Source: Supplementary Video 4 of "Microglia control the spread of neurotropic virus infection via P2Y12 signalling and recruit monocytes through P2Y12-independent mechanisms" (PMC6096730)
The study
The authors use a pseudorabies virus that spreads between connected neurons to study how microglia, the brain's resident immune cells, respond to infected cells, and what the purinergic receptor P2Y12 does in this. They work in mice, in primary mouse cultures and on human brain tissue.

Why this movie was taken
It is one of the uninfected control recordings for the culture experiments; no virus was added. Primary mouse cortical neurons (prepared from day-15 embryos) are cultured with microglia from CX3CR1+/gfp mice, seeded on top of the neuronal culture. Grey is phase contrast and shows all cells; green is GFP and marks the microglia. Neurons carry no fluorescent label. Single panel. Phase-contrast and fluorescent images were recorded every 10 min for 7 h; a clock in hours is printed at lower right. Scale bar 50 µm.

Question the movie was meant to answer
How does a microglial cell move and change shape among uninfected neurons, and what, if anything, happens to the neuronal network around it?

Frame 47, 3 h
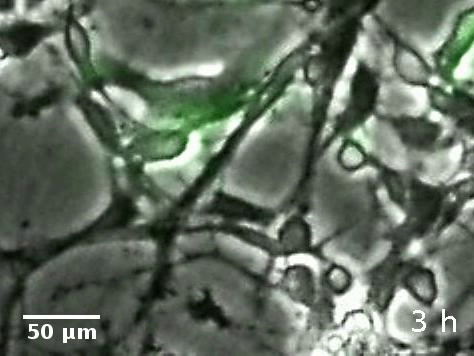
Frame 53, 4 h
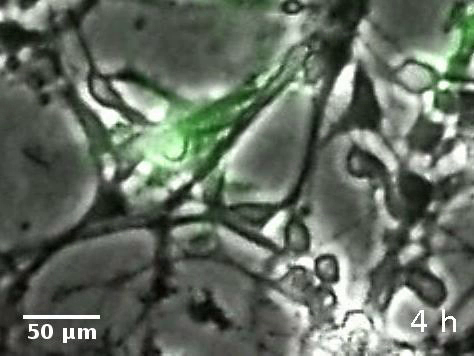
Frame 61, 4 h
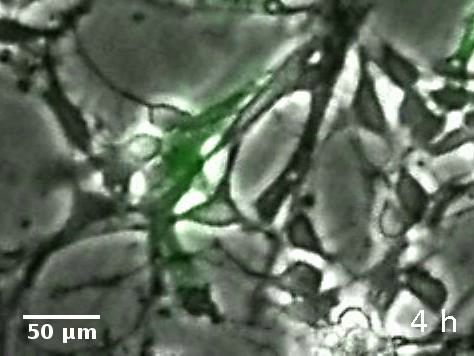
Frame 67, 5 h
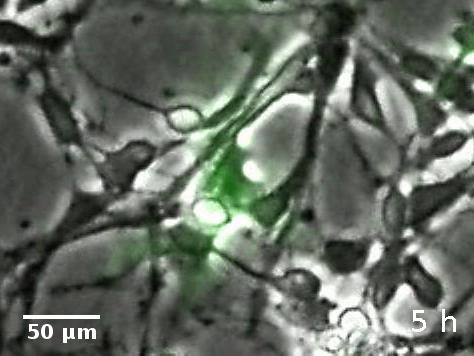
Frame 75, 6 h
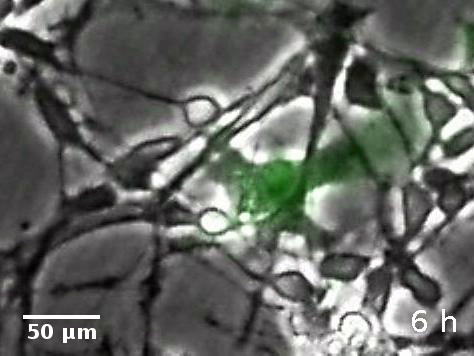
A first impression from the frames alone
Microglia reaches about 100 µm to a static dark clump, takes it up its process and breaks it into granules, without any virus. The dark clump stays in place from the first frame until about frame 59. A GFP-positive process then lands on it, GFP fills in behind the tip, and the mass moves up the shortening foot and becomes granules within the GFP by frame 67. The cell body hardly moves, so the process fetches the clump instead of the cell walking over it. Removal is seen. Phagosome formation at a distant tip followed by transport is an inference, and surface dragging is not excluded. It matters because directed reach and clearance would be part of the uninfected baseline.

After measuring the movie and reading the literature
A microglial arm fetches debris without any virus
In one event in an uninfected culture, a microglial cell stretched an arm about 100 µm to a dark clump that had not moved for almost 5 hours and pulled most of it away within about 20 minutes; whether it swallowed the clump or only dragged it cannot be seen.

What this movie cannot test comes first: whether the debris ends inside the cell, and whether the arm was aimed at it. What it does show is one removal event (1 clump, 1 cell, 1 uninfected movie).

A dark, ragged clump of about 310 µm² sits in an open window below the central junction and keeps its shape and place for 29 of 29 time points, 4.7 h. Each image is stored twice, so the event spans only six 10-min steps. Between frames 57 and 59 a microglial arm, first following an existing strand, advances about 48 µm and its GFP reaches the clump, about 100 µm from the centre of the body. By frame 61 a broad lamella abuts the clump, now rounder and shifted toward the cell. One step later 86% of the site darkness is gone and a lobed dark mass lies 30-35 µm higher, largely under GFP. The clump moved about 30 µm in that step, the body about 13 µm. Template matching falls from 0.96 to 0.31 at the clump, while a dark structure in the next window is kept to the end.

Several measurements go against the first reader's tidy ending. The body moves about 40 µm in frames 57-65. Dark pieces return to the site, up to half the original darkness at frame 71, mostly outside detectable GFP, and a streak lasts to about frame 81. Foot darkness accounts for only about a third of the loss. So removal is staged, with leftovers, and breakdown into internal granules is not shown. Nor is the reach unique: GFP also enters the four other windows measured.

I favour lifting of adherent debris with at least partial uptake (about 65%) over raking along the surface alone (about 30%). A probable short-range pickup occurs in infected Video 5; none was seen in sampled frames of uninfected Videos 3 and 6, so long-arm retrieval repeats in 0 of 3.

The paper cites this movie for neurons contacted without 'phagocytic activity' and does not mention the clump, yet plots non-zero phagocytosis in uninfected controls. Branch-tip phagocytosis with transport to the body is known in zebrafish, microglial phagocytosis in co-culture is known, and so is lifting of adherent targets by macrophages. What remains new is the length of one arm's reach. It is a familiar behaviour and a small caveat to how the control is worded.

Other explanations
1. Surface dragging or raking without uptake: fits the fragments outside GFP and the rise in site darkness to frame 71. Widefield phase every 10 min cannot exclude it. About 30% as sole account; it may also be the first step of uptake.
2. Chance detachment or drift unrelated to the cell: the clump kept its place for 29 of 29 time points, changed within 20 min of contact, moved toward the cell, and the neighbouring dark structure stayed. About 2%.
3. Focus change or the cell merely covering the clump: still absent after the cell leaves. About 2%.
4. Splice or compression artefact: paired frames and clock are regular. About 1%.
5. Directed reach (ATP/P2Y12) versus sampling: undecided, a question separate from 1-4; arms into several windows favour sampling.
6. Clump identity: fixed shape with no blebbing for 4.7 h favours old residue over a dying neuron; unknown.

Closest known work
Nearest: PMC9674339 (opened), zebrafish microglia form phagosomes at the tips of long branches (average 20 µm) and carry them to the cell body. Same sequence proposed; differs in being in vivo, with apoptotic neurons, a membrane label and 30-s imaging. Left as new: only a reach about five times longer, on adherent debris, in a mammalian uninfected culture, n = 1, with uptake unproven.
PMC4768090 (opened): microglia phagocytose an apoptotic neuron in label-free time-lapse of neuron co-cultures. Same setting; no long-arm retrieval in the passages read.
PMC3791455 (opened): macrophages lift surface-bound bacteria by filopodial hook and lamellipodial shovel. Similar adherent-target problem; different cell, target and scale.
PMC4553390 (opened): zebrafish microglia engulf ablated neurons in about 27 min; body shifts to the site and injury is imposed.
PMC6096730 (source, opened): control phagocytosis in Fig. 4r,s.
PMC2869227 (not opened; abstract): particle uptake by microglia in basal conditions.

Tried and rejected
Rejected as sole cause: drift, spliced frames, focus or covering, spontaneous detachment. Darkness balance between site and foot: does not balance. GFP-over-dark overlap as an inside/outside test: too coarse. Summed darkness of the neighbouring structure rose after frame 63, so it was replaced as control by template matching, which shows the structure kept while the clump match falls. Uniqueness of the reach: failed, GFP enters other windows too. Second uninfected case in Videos 3 and 6: none seen. Earlier draft gave uptake 75%; lowered to 65% because the tests for it are indirect or went against it.

